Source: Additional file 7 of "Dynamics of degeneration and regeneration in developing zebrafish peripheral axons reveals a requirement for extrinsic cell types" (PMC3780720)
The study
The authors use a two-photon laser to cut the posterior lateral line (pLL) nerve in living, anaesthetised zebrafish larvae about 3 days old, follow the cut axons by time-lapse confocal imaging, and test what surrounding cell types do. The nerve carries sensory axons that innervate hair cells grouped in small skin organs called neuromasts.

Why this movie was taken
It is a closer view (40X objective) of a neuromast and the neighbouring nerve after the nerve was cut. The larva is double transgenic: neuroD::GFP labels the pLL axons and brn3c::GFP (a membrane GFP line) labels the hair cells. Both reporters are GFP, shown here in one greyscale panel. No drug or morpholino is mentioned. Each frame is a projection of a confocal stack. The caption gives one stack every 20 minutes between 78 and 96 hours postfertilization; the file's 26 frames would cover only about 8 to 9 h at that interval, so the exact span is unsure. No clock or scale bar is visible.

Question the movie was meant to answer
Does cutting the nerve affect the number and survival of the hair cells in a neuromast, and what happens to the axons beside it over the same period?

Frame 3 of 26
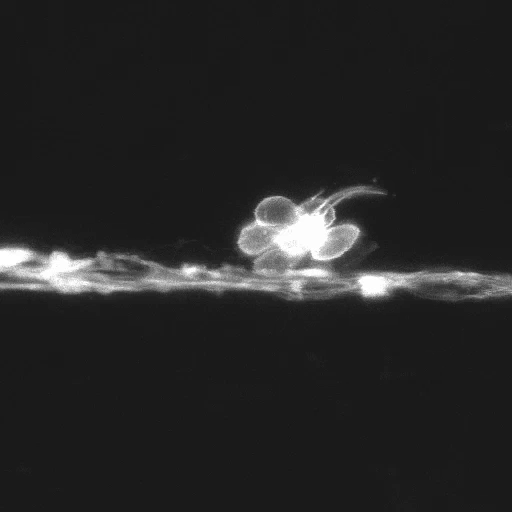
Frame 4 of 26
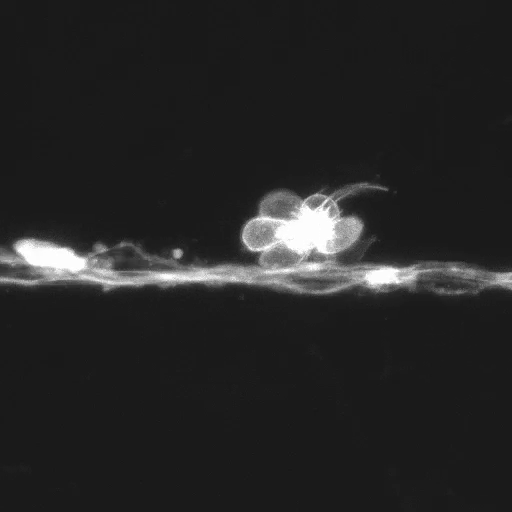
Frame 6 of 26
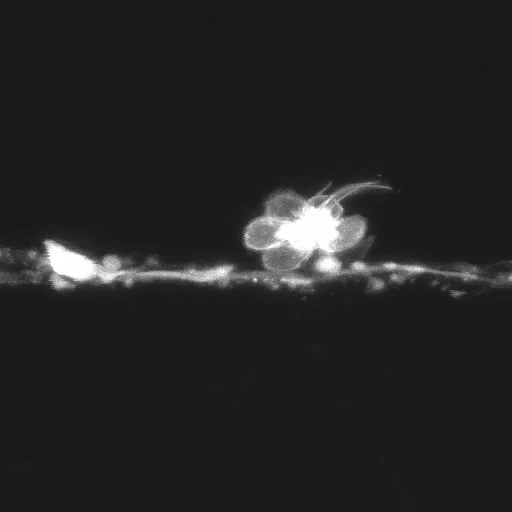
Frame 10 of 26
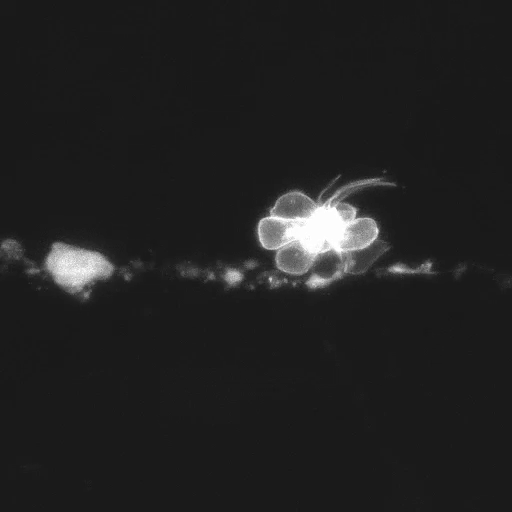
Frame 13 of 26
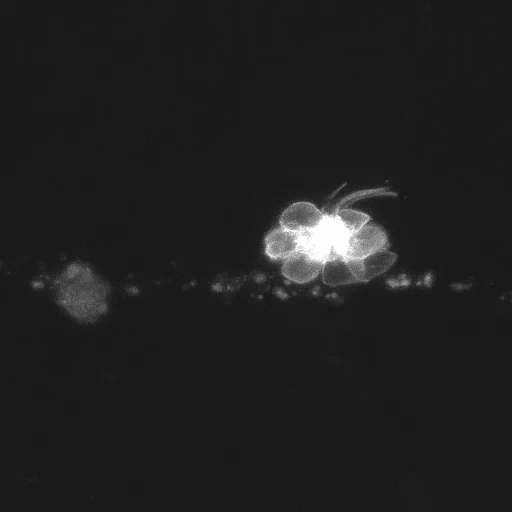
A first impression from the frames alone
A bright axonal body rounds up at the hair cell base and vanishes where the second dim 'hair cell' then appears. Frames: a rounded GFP body sits against the rosette base in 6-7, becomes an oblique mass in 8, a compact very bright ball in 9, a smear in 10, and is gone by 11. Patchy label climbs between the rosette and the tapered cell in 8-10. A dim rounded cell is outlined at this place from 10-11 and stays to the end. Inference: the body may be a collapsing afferent terminal or branch. The new outline could then be a cell that took up axonal GFP, a young hair cell switching on brn3c, or a cell simply unmasked. The notes favour a young hair cell and do not link it to the lost axonal body. If uptake is right, counting this outline as a hair cell would be wrong.

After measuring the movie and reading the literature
Nerve debris uncovers a cell already there
In one sense organ, after its nerve was cut, a bright lump of dying axon gathered underneath and was gone within about two hours; the faint cell that seems to take its place could already be seen beside the lump, so it was most likely uncovered rather than created or filled by axon label.

What cannot be tested comes first: this is one neuromast, one colour and a projection, with no second 40X movie, so the cause of the event and the identity of its cells are inferred.

When the lateral line nerve is cut, its detached axons break up and are cleared while most hair cells carry on. The first reader saw a bright axonal body form at the neuromast base, vanish, and give way to a dim cell, and asked whether that cell had taken up axonal GFP.

The body is real, in 5 of 5 frames (6-10). It is compact in 6-7, oblique in 8, a round partly saturated ball in 9 and a smear in 10; nothing remains above threshold in 11. Its centre shifts about 24 pixels between frames 6 and 9, and its signal rises at frame 8, so it does not simply round up and fade in place. Matching Fig 5 to frames 1 and 15 gives about 26 minutes per frame, placing its loss about four hours after the cut, within the paper's control clearance time.

The succession is not supported. The dim cell is visible beside the body in frames 7-8 and outlined in 9. Compared with the body's outer side at the same distance, plus rosette glare, the cell side is too bright for haze in frames 7-9, 3 of 3. Frame 6 fails that control. The interior stays close to the neighbouring tapered cell and does not rise as the body goes. A grey wedge holds the same place in frames 1-4, brighter than a comparable notch on the other side, and in the published 0 hpa panel; that control is imperfect, so presence from the start is likely, not shown.

The best account is unmasking: a dim brn3c-positive cell, probably a young hair cell, was hidden by bright axons and then by debris. Whether the body is a collapsed terminal, a nerve swelling or debris inside a phagocyte is undecided. Motile cells carrying axonal label are described in other zebrafish nerves, and leukocytes sit on this cut nerve in Fig 4.

One feature stays open. From frame 16 a bright inclusion lies within the dim cell's outline. It follows the break-up of a neighbouring hair cell, not the loss of the axonal body, and may only overlap in projection.

The other movies opened, 0 of 3, can test this: they are 20X or lack hair cells by design. The finding is ordinary debris clearance plus masking. It does not bear on the paper's hair cell counts, which came from fixed larvae.

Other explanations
Uptake of axonal GFP makes a non-hair cell visible. Against: seen in 3 of 3 frames (7-9) before the body vanishes; no level rise afterwards; membrane-like outline. For: single colour and saturation cannot exclude uptake, including early uptake from axons before frame 7. About 5%.
Young hair cell switching on brn3c at frames 10-11. Against: similar level in 7-9. About 5%; a slower, earlier onset about 18%.
Body is a collapsed terminal, branch or nerve swelling. For: lies at the hair cell base, and on the last intact strand in frames 6-7. Against: shifts about 24 px and changes shape. About 45%.
Body is debris inside a phagocyte (leukocyte or Schwann cell). For: movement and shape change; Fig 4 shows compact and elongated lysC::GFP leukocytes on the cut nerve; signal gain at frame 8 would fit further uptake. Against: no phagocyte marker; separate bodies could succeed one another at 26 min sampling. About 45%. The last two are compatible.
Drift, focus or repeated frames. Against: five successive frames, changing shape, neighbours stable. Under 3%.

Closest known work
Nearest: PMC3780720 (source, opened). Same movie; reports axon debris clearance helped by leukocytes, and hair cell differentiation during degeneration. It leaves unmentioned this one body and the dim cell; neither is a new kind of event.
PMC4109997 (opened, passages): in zebrafish cranial sensory nerves motile cells gain axonal label, presumed engulfed debris, and glia take part. Same kind of event as one option for the body; different nerves and chemical ablation.
PMC7820375 (opened, passages): macrophages enter neuromasts and engulf hair cell debris after neomycin; notes that inner ear supporting cells also engulf dying cells. Not axon debris.
PMC2637426 (opened, passages): neuromast hair cells are born in pairs and are visible in brn3c:GFP. Compatible with two dim neighbours being young cells, but does not test it.
PMC10110399 (abstract only): Langerhans cells engulf axon debris in adult zebrafish skin.
What is left as new: nothing established.

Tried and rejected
GFP transfer signature (interior rise as the body fades): none found, but saturation prevents a mass balance, so small uptake is not excluded.
Haze control around the body: passed in frames 7-10, failed in frame 6, so my earlier claim for frames 6-8 is narrowed to 7-9. Early-frame notch control: supports a dim cell in frames 1-4 but is imperfect.
The automatic interior minimum escaped the cell in several frames from 11 on (values 34-44); profiles and percentiles are used instead. Frames 13 and 16 are affected by registration or brightness shifts (tapered-cell box 98 and 146), so no level claim is made after frame 12 beyond the gap 10th percentile (59-65 in 11-15, 97 at frame 16).
The left-body comparison uses a summed box signal (238,740 to 73,244 between frames 10 and 11); the base box did not follow the nerve, rising 9,222 to 43,736 between frames 7 and 8 while the right-hand nerve fell 28,856 to 16,923.
Three other movies could not test the event. Fig 5's 50 um scale bar looks too large for a neuromast, so only pixels are given.

